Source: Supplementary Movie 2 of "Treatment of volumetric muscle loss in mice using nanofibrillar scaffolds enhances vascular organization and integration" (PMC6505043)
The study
The authors grow mouse C2C12 myoblasts on strips of collagen nanofibrils that are either aligned or randomly oriented, with or without human microvascular endothelial cells, and compare the resulting muscle in culture and after implantation into injured mouse leg muscle.

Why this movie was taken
It is part of the test of contractile function in culture. Myoblasts on an aligned scaffold were switched to low serum for 5 days to fuse into myotubes, then cultured with endothelial cells for 4 more days. On day 9 the construct was paced at 1 Hz (0.8 ms pulses, 50 V, platinum electrodes, 37 °C). Single-panel bright-field view, with no fluorescent marker shown. The scaffold edge is at the far right, and the nanofibrils run parallel to the horizontal axis. The methods give 25 frames per second and 10 s recordings; this file has 96 frames, so its exact time span is uncertain. No clock or scale bar is visible. A companion movie shows a randomly oriented scaffold.

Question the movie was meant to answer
Does the construct move during electrical pacing, and if so, how much, where, in what direction and with what timing?

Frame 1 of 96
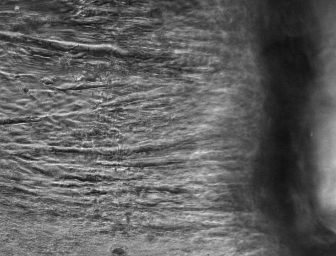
This construct is a small engineered muscle: C2C12 myoblasts have withdrawn from the cell cycle in low serum and fused into multinucleated myotubes on aligned collagen nanofibrils, and endothelial cells have shared the culture for four days. The collagen guides the myoblasts by contact, so they elongate and fuse end to end along the fibrils. That arrangement shows here as long, mostly parallel cords running toward the scaffold edge, with a few crossing obliquely or curving. Contrast comes only from refraction and absorption, so I cannot tell endothelial cells from unfused myoblasts, or see sarcomeres.

In muscle generally, a field pulse depolarises the membrane, voltage sensors in it trigger calcium release from the sarcoplasmic reticulum, and calcium binding to troponin lets myosin pull on actin. Each pulse should yield one brief twitch, then relaxation as calcium is pumped back. If the myotubes are mature enough and mechanically joined through the matrix, their forces should add along the fibril axis and tug the sheet and perhaps its edge, once per second.

A single frame cannot show whether the tissue is resting or mid-twitch. The myotubes look continuous and attached, so this serves as the reference position. The tissue near the edge is blurred, probably out of focus, so small movements there will be harder to judge.

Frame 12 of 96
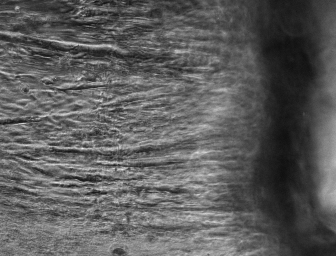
The myotubes are at rest, with no sign of cross-bridges pulling. The in-focus cords and the blurred border stay where they were in frame 1, the distance between them does not shorten, and the only shift is a slow, common drift of about 0.1% of the field width along the fibrils. Because tissue and border share that drift, it is probably the construct, holder or view moving rather than muscle shortening.

One thing does move: a bright speck beside the border jumps between frames 1 and 2, mostly along the border and a little inward, then creeps slowly the same way. The border's outline does not jump with it, so the speck is probably loose debris carried by the medium, and its jump says nothing about contraction. The recording may also have lost time between those two frames.

Frames 1 to 12 therefore serve as a resting reference. If the pulses excite these myotubes, the first sign should be a sudden change shared by many cords, with tissue points drawing closer together along the fibrils.

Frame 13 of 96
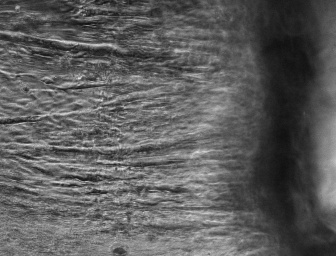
The myotubes have most likely begun a twitch, and the tissue is shortening along the fibrils. After the quiet of frame 12, the in-focus cords, a rounded body among them and a dark body on the sheet all move toward the scaffold edge within one frame, while the blurred border is drawn slightly inward to meet them. Within the in-focus tissue itself, the part deep in the strip moves farther than the part near the edge, so the tissue between them has shortened by roughly 0.15%. A shift of the whole construct would not bring these regions together.

The sheet also moves sideways across the fibrils by at least as much, away from the side carrying the dark body. Border and interior share that component, so it could be an oblique pull, a swing of the strip or movement of its holder.

In muscle, voltage-triggered calcium release followed by cross-bridge pulling would give such an abrupt start, though this movie shows neither calcium nor the pulse. A return followed by another step one second later would tie it to pacing.

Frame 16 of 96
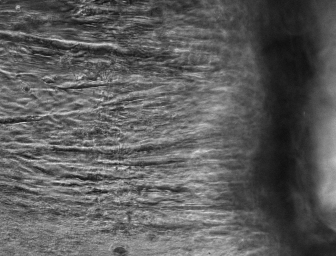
The myotubes are still gaining force and are now close to the peak of the twitch, with more cross-bridges recruited and slack in the collagen taken up. From frame 13 to 16 the sheet keeps moving toward the scaffold edge and sideways in smaller and smaller steps, and the shortening within the in-focus tissue nearly doubles, to about 0.3% along the fibrils. Border tissue stays drawn inward relative to rest while the interior advances, so tissue near the edge is still being compressed from both sides.

The parts deepest in the strip move together, as if carried, and the convergence is greatest toward the edge. The active myotubes pulling hardest may therefore lie there, or that end may simply be more compliant.

At 25 frames per second the peak comes about 0.12 s after the first displaced frame, a plausible rise for a twitch. If the file spans 10 s it would be about 0.3 s. Recoil should follow as calcium is pumped back into the sarcoplasmic reticulum.

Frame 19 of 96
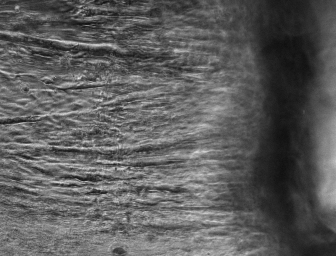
The myotubes are relaxing, but only part of the way. From frame 17 the cords, the rounded body, its neighbouring granule and the large dark body move away from the scaffold edge, fastest around frames 17 to 19. By frame 19 their position along the fibrils is almost what it was before the twitch, yet about half of the sideways displacement remains, and so does roughly two thirds of the shortening between deep tissue and tissue near the edge. The border is still drawn inward.

Position alone would thus suggest full relaxation, whereas the spacing of tissue points says that many myotubes are still under tension or that the collagen has not yet sprung back. That is expected if calcium reuptake and cross-bridge detachment take longer than activation.

A reversal makes a one-way shift of the sheet unlikely. The rise took three or four frames and the return is already taking longer, an asymmetry typical of muscle twitches. A repeat at the pacing interval is still needed to link the cycle to the pulses.

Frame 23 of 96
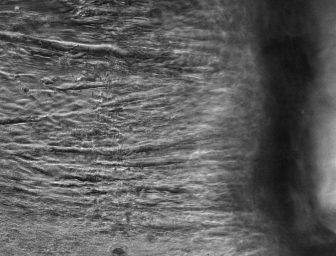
The myotubes are finishing their relaxation. Between frames 19 and 23 the cords and bodies continue smoothly back across the fibrils to near their resting line, with a smaller movement away from the scaffold edge. The shortening between deep and edgeward tissue falls by about half again, leaving roughly a third of the peak. The border remains slightly inward of its resting place.

This is a continuation of the recoil, because the tissue points are still spreading apart and no new convergence appears; a second pull would bring them together. As the last cross-bridges detach, stretched collagen and cell matrix probably set this slower tail, though slow calcium removal would look the same.

About ten frames after onset, the tissue is not fully restored. At 25 frames per second that is 0.4 s, leaving time to recover before a pulse one second after the first.

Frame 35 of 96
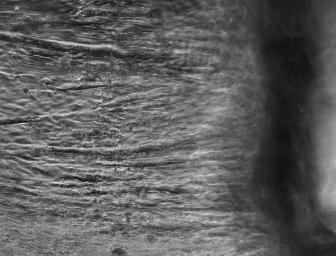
The myotubes complete their recovery and then rest. The last of the shortening between deep and edgeward tissue is gone by about frame 27, some 0.55 s after onset at 25 frames per second, and it stays absent through frame 35. Few cross-bridges are probably attached now, and the elastic collagen and cell matrix hold the strip at its resting length. A slight shift of the whole view around frames 27 to 29 is shared by the border, so it is not contraction.

That silence constrains the timing. If the file spans 10 s, 1 Hz pulses come about every ten frames, so at least one should have fallen in this interval; either the myotubes did not respond visibly or that time base is wrong. At 25 frames per second, a pulse that produced the frame 13 movement would be followed by the next near frame 38.

The speck beside the border creeps on along the edge while the tissue is still. Its steady path fits debris drifting in the medium.

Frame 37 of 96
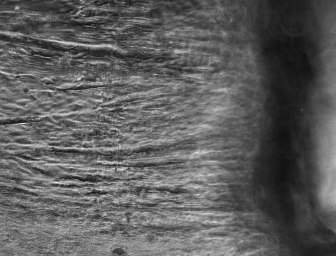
The myotubes are still resting, with no second twitch yet. From frame 35 to 37 the cords and bodies drift very slightly toward the scaffold edge, but the border drifts the same way by a similar amount, so no part of the tissue draws closer to another. Contraction in the first cycle did the opposite: deep tissue moved toward the edge while border tissue was drawn inward. This shared drift is therefore more likely slow movement of the construct or the view.

The rest fits the shorter time base. At 25 frames per second, a 1 Hz pulse leaves 25 frames between onsets, and this is the 24th frame after the first displaced one, so the next onset is due one frame later. The calcium store has had about half a second of quiet since the tissue recovered, probably enough to refill.

The speck beside the border does not step either.

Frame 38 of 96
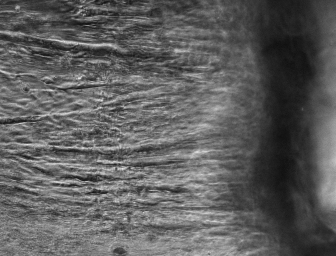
The myotubes have begun a second twitch. Between frames 37 and 38 the rounded body, its neighbouring granule, the large dark body and the cords all jump toward the scaffold edge, with a sideways movement across the fibrils of equal or greater size. As in the first cycle, border tissue is drawn inward at the same moment and the in-focus tissue shortens by about 0.15% along the fibrils.

The onset falls exactly 25 frames after the first, which is one second at 25 frames per second. The simplest reading is that each pulse triggers calcium release and a brief cross-bridge pull; the 10 s time base would make the gap about 2.6 s and no longer fits 1 Hz.

The convergence of tissue points argues that at least part of this movement is shortening within the view. The shared sideways part does not, and could be an oblique pull or a swing of the strip. The speck beside the border steps outward, opposite to the blurred border tissue around it, so it probably is not fixed to that tissue.

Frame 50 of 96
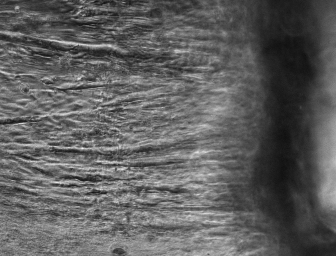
The myotubes have peaked and relaxed from their second twitch. Force builds for another two frames, so the shortening within the in-focus tissue tops out near frame 40 at about 0.3% along the fibrils, as in the first cycle. The tissue then lengthens steadily: about two thirds of the peak shortening remains at frame 44, half near frame 46, and almost none by frame 50. There is no plateau, only a quick rise followed by a slower decline.

At 25 frames per second the rise takes about 0.1 s and recovery about 0.4 s. Calcium reuptake and cross-bridge detachment would account for the decline, with stretched collagen and cell matrix restoring length; the movie cannot separate them.

The cords and bodies return along and across the fibrils, and the border moves back out as the tissue lengthens. A small sideways offset remains at frame 50, shared by the whole view. Two cycles of the same size and shape make a chance bump very unlikely. The next onset should come near frame 63.

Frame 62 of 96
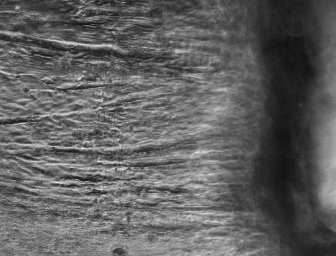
The myotubes are resting before their next pulse; no third twitch has begun. The cords, rounded body and granule do lie slightly nearer the scaffold edge than at frame 50, but they reach this place by slow drift over several frames, and the border drifts with them. The distance between deep and edgeward tissue is unchanged from rest, so no shortening accompanies it.

A brief shift around frames 50 to 56 is of the same kind: tissue and border go toward the edge and back together, without any convergence. It occurs midway between expected pulses and looks like movement of the whole construct or view. Such shared movement shows why displacement alone is a poor sign of contraction here, whereas shortening between tissue points has appeared only with the two twitches.

At 25 frames per second the next onset is due at frame 63. The speck beside the border keeps creeping along the edge with no beat, as drifting debris would.

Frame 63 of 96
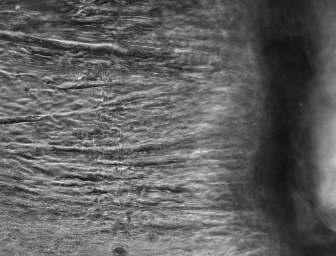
The myotubes have begun their third twitch, within this single frame and exactly 25 frames after the second. The cords and the large dark body jump toward the scaffold edge and, by a larger amount, sideways across the fibrils, while border tissue is drawn inward. Shortening within the in-focus tissue goes from none at frame 62 to about 0.15%, the same first step as in the earlier cycles.

Three evenly spaced onsets at 1 Hz on the 25 frames per second base now tie the movement to pacing. The repeated pattern, with the interior moving outward and the border inward, is what cross-bridges shortening the tissue between them would produce, and is hard to explain by a rigid jolt of the construct.

The sideways part remains ambiguous because every region shares it. The speck beside the border moves outward in the same frame as the tissue, so it shows no delay that would report a wave of force spreading through the sheet.

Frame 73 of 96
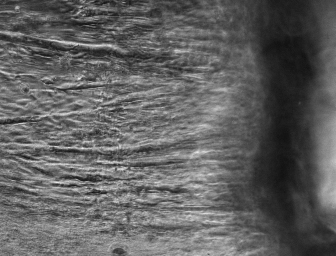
The myotubes have passed the peak of their third twitch and are most of the way through relaxation. Shortening rises until about frame 66, to the same 0.3% along the fibrils as before, then falls steadily; by frame 73 a little under a third of it is left. The cords, the granule near the rounded body and the large dark body move back away from the scaffold edge and across the fibrils together, while the border eases outward relative to them.

The even size of three twitches suggests that the calcium stores and contractile machinery recover between pulses, with neither fatigue nor build-up over this short span. The quick rise and slower return again suit fast calcium release followed by slower reuptake, cross-bridge detachment and recoil of collagen and matrix.

The speck beside the border returns a few frames after the fastest recoil of the tissue. It is probably loose, so that delay need not describe the sheet. The next onset should come near frame 88.

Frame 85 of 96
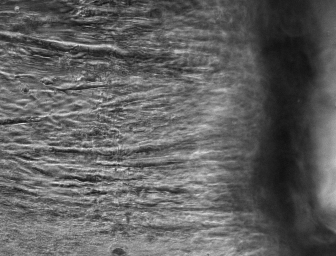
The myotubes finish relaxing and then rest. The last shortening between deep and edgeward tissue disappears soon after frame 73 and stays absent to frame 85, while the remaining sideways displacement is also undone. This tail of recovery fits the last cross-bridges detaching and slow settling of collagen and cell matrix, as after the earlier twitches. A small shift away from the scaffold edge around frames 76 to 78 is shared by tissue and border, so it is not a length change in the muscle.

Quiet is expected here. Onsets came at frames 13, 38 and 63, so 1 Hz pacing at 25 frames per second puts the next at frame 88, and there has been no extra, spontaneous twitch between pulses. The myotubes appear to contract only when driven, at least over these few cycles.

The speck beside the border drifts farther along the edge, out of step with the tissue.

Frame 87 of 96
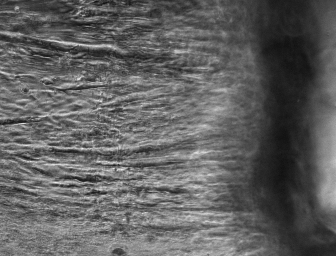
The myotubes are still between twitches, or any force they have started to develop is too small to show. The rounded body, its neighbouring granule, the large dark body and the nearby cords hold their positions from frame 85 through 87, with no sudden step toward the scaffold edge. The blurred border eases inward very slightly, and the tissue near it by even less, but gradually and without the jump that opened each earlier cycle, so I would not count it as contraction.

The wait is as long as pacing predicts. At 25 frames per second, 1 Hz means 25 frames between onsets, and the earlier ones at 13, 38 and 63 put the next at frame 88. Half a second or so of rest has by now separated full recovery from the coming pulse, so calcium stores should be refilled and the strip is back near its resting length.

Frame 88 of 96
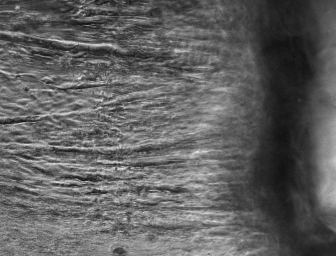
The myotubes have begun their fourth twitch, as the next pulse probably releases calcium from the sarcoplasmic reticulum and cross-bridges start to pull. After the quiet through frame 87, the rounded body, its neighbouring granule, the large dark body and the cords all jump toward the scaffold edge within one frame, and move sideways across the fibrils by at least as much. Deep tissue again moves farther than tissue near the edge, while the blurred border moves slightly inward, so the tissue between them shortens.

Onsets at frames 13, 38, 63 and 88 are exactly 25 frames apart, which is 1 Hz at 25 frames per second. This regularity ties the movement to pacing, and the shortening makes contraction within the view a better explanation than a rigid jolt. Without an unpaced or myosin-blocked control, some pulse-driven movement of the construct could still contribute, especially to the shared sideways part.

The speck beside the border steps outward in the same frame.

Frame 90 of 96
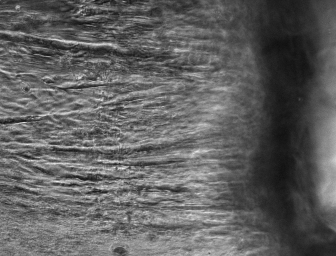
The myotubes have built up to about the peak of their fourth twitch, with cross-bridges holding force before enough calcium has been pumped back for relaxation. From frame 88 to 90 the rounded body, its neighbouring granule, the large dark body and the cords move substantially farther toward the scaffold edge and sideways, nearly doubling their first step. Shortening within the in-focus tissue reaches about 0.3% along the fibrils, as in each earlier cycle, and the border stays drawn inward.

At 25 frames per second this is 0.08 s after the first visible movement, matching the earlier rises. Four twitches of nearly equal strength suggest that each pulse recruits much the same myotubes.

The convergence is greatest toward the scaffold edge, so force is probably transmitted through, or made in, the tissue there, while the deepest cords are mostly carried along. Recoil should now begin within a few frames.

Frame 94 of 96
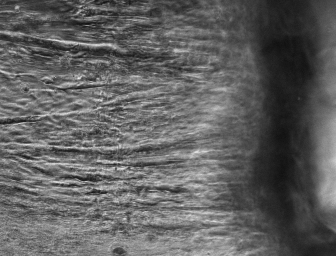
The myotubes have begun to relax from their fourth twitch, though much tension probably remains. From frame 90 to 94 the rounded body, its neighbouring granule, the large dark body and the cords move away from the scaffold edge, losing most of their displacement along the fibrils and about 40% of the sideways part. Yet the in-focus tissue has regained only about a fifth of its lost length, and the border is still drawn inward. Part of this backward motion is therefore shared by the whole view and overstates the relaxation.

Calcium is probably returning to the sarcoplasmic reticulum, cross-bridges are detaching and stretched collagen is beginning to pull the strip back. At 25 frames per second this is about 0.25 s after onset, when the earlier twitches also kept more than half of their shortening.

The speck beside the border moves back inward a little, out of step with the border tissue, which suits loose debris.

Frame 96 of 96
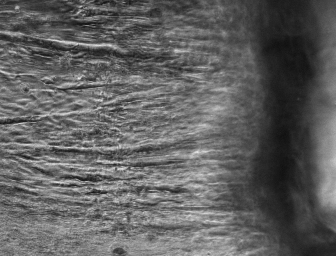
The myotubes are still relaxing when the movie ends. From frame 94 to 96 the sheet continues back across the fibrils and the border moves outward, so about half of the fourth twitch's shortening remains. Earlier cycles needed several more frames to lose the rest, which this file does not show. Some cross-bridges are probably still attached, or the collagen and cell matrix are still recoiling.

Overall, the tissue shortened and began to recover four times, 25 frames apart. The 96 frames then cover about 3.8 s, an excerpt of a 10 s recording. Each twitch shortened the in-focus tissue by about 0.3% along the fibrils and displaced it toward the edge and sideways by similar amounts. Convergence of interior and border argues for contraction within the view, although an unpaced or myosin-blocked control would be needed to prove it. The effects of alignment and endothelial cells need comparison constructs.

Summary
C2C12 myotubes lie as mostly parallel cords along the collagen nanofibrils, so force from many fused cells should add along one axis. In muscle generally, each pulse depolarises the membrane, releases calcium from the sarcoplasmic reticulum and starts cross-bridge pulling; calcium reuptake then lets elastic matrix restore the tissue.

Here the tissue twitched four times, with the first displaced frames at 13, 38, 63 and 88. Each time, deep tissue moved toward the scaffold edge while the blurred border was drawn inward, so the in-focus tissue between shortened by about 0.3% along the fibrils. Shortening peaked about 0.1 s after the first displaced frame at 25 frames per second, then faded over roughly 0.4 s, with rest before the next onset. The four peaks are nearly equal. The fourth relaxation is cut off half-way.

The bright speck beside the border is probably loose debris: it jumped between frames 1 and 2 while the border stayed put, then drifted along the edge.

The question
The construct moves during pacing. In-focus tissue shifts toward the edge by about 0.25% of the field width and sideways across the fibrils by slightly more, about 0.33%. The sideways part is shared from deep tissue to border; the part along the fibrils is greatest deep in the strip, fades toward the edge and reverses at the border. Onsets are exactly 25 frames apart, 1 Hz if the file keeps 25 frames per second. Small shared shifts between beats, such as frames 50–56, involve no shortening and are not twitches.

The one companion movie of a randomly oriented construct also moves every 25 frames, but by about a third as much and with almost no shortening along the same axis. That is a single pair, so it suggests an effect of alignment without testing it. In other engineered muscle, paced displacements of about 1 µm have been reported (PMC9282836); here no scale bar allows comparison. Without a pulse marker or unpaced control, latency and some pulse-driven movement remain open. The movie cannot test the endothelial cells.

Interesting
Shortening is uneven: the deepest cords move together, and convergence grows toward the scaffold edge (frames 13–16, 38–40, 63–66, 88–90). Myotubes near the edge may pull hardest, or that end may be softer. I am fairly sure of the pattern in focus, less sure at the blurred border, and unsure of the cause. Out-of-plane tilt could mimic some of it. Whole-strip strain mapping with calcium imaging and side views would separate these.

The sideways movement is as large as the movement along the fibrils, although the cords run along them. Oblique myotubes, a swinging strip or the holder could cause it. I am sure of the movement, unsure of the source. A fixed mark on the holder, plus blocking myosin while pacing, would tell.

Relaxation is several times slower than the rise, with no plateau. Slow calcium reuptake or viscous matrix could cause it. I am fairly sure of the asymmetry. Faster imaging of calcium and length together, with mild collagenase or slowed calcium pumps, would separate them.

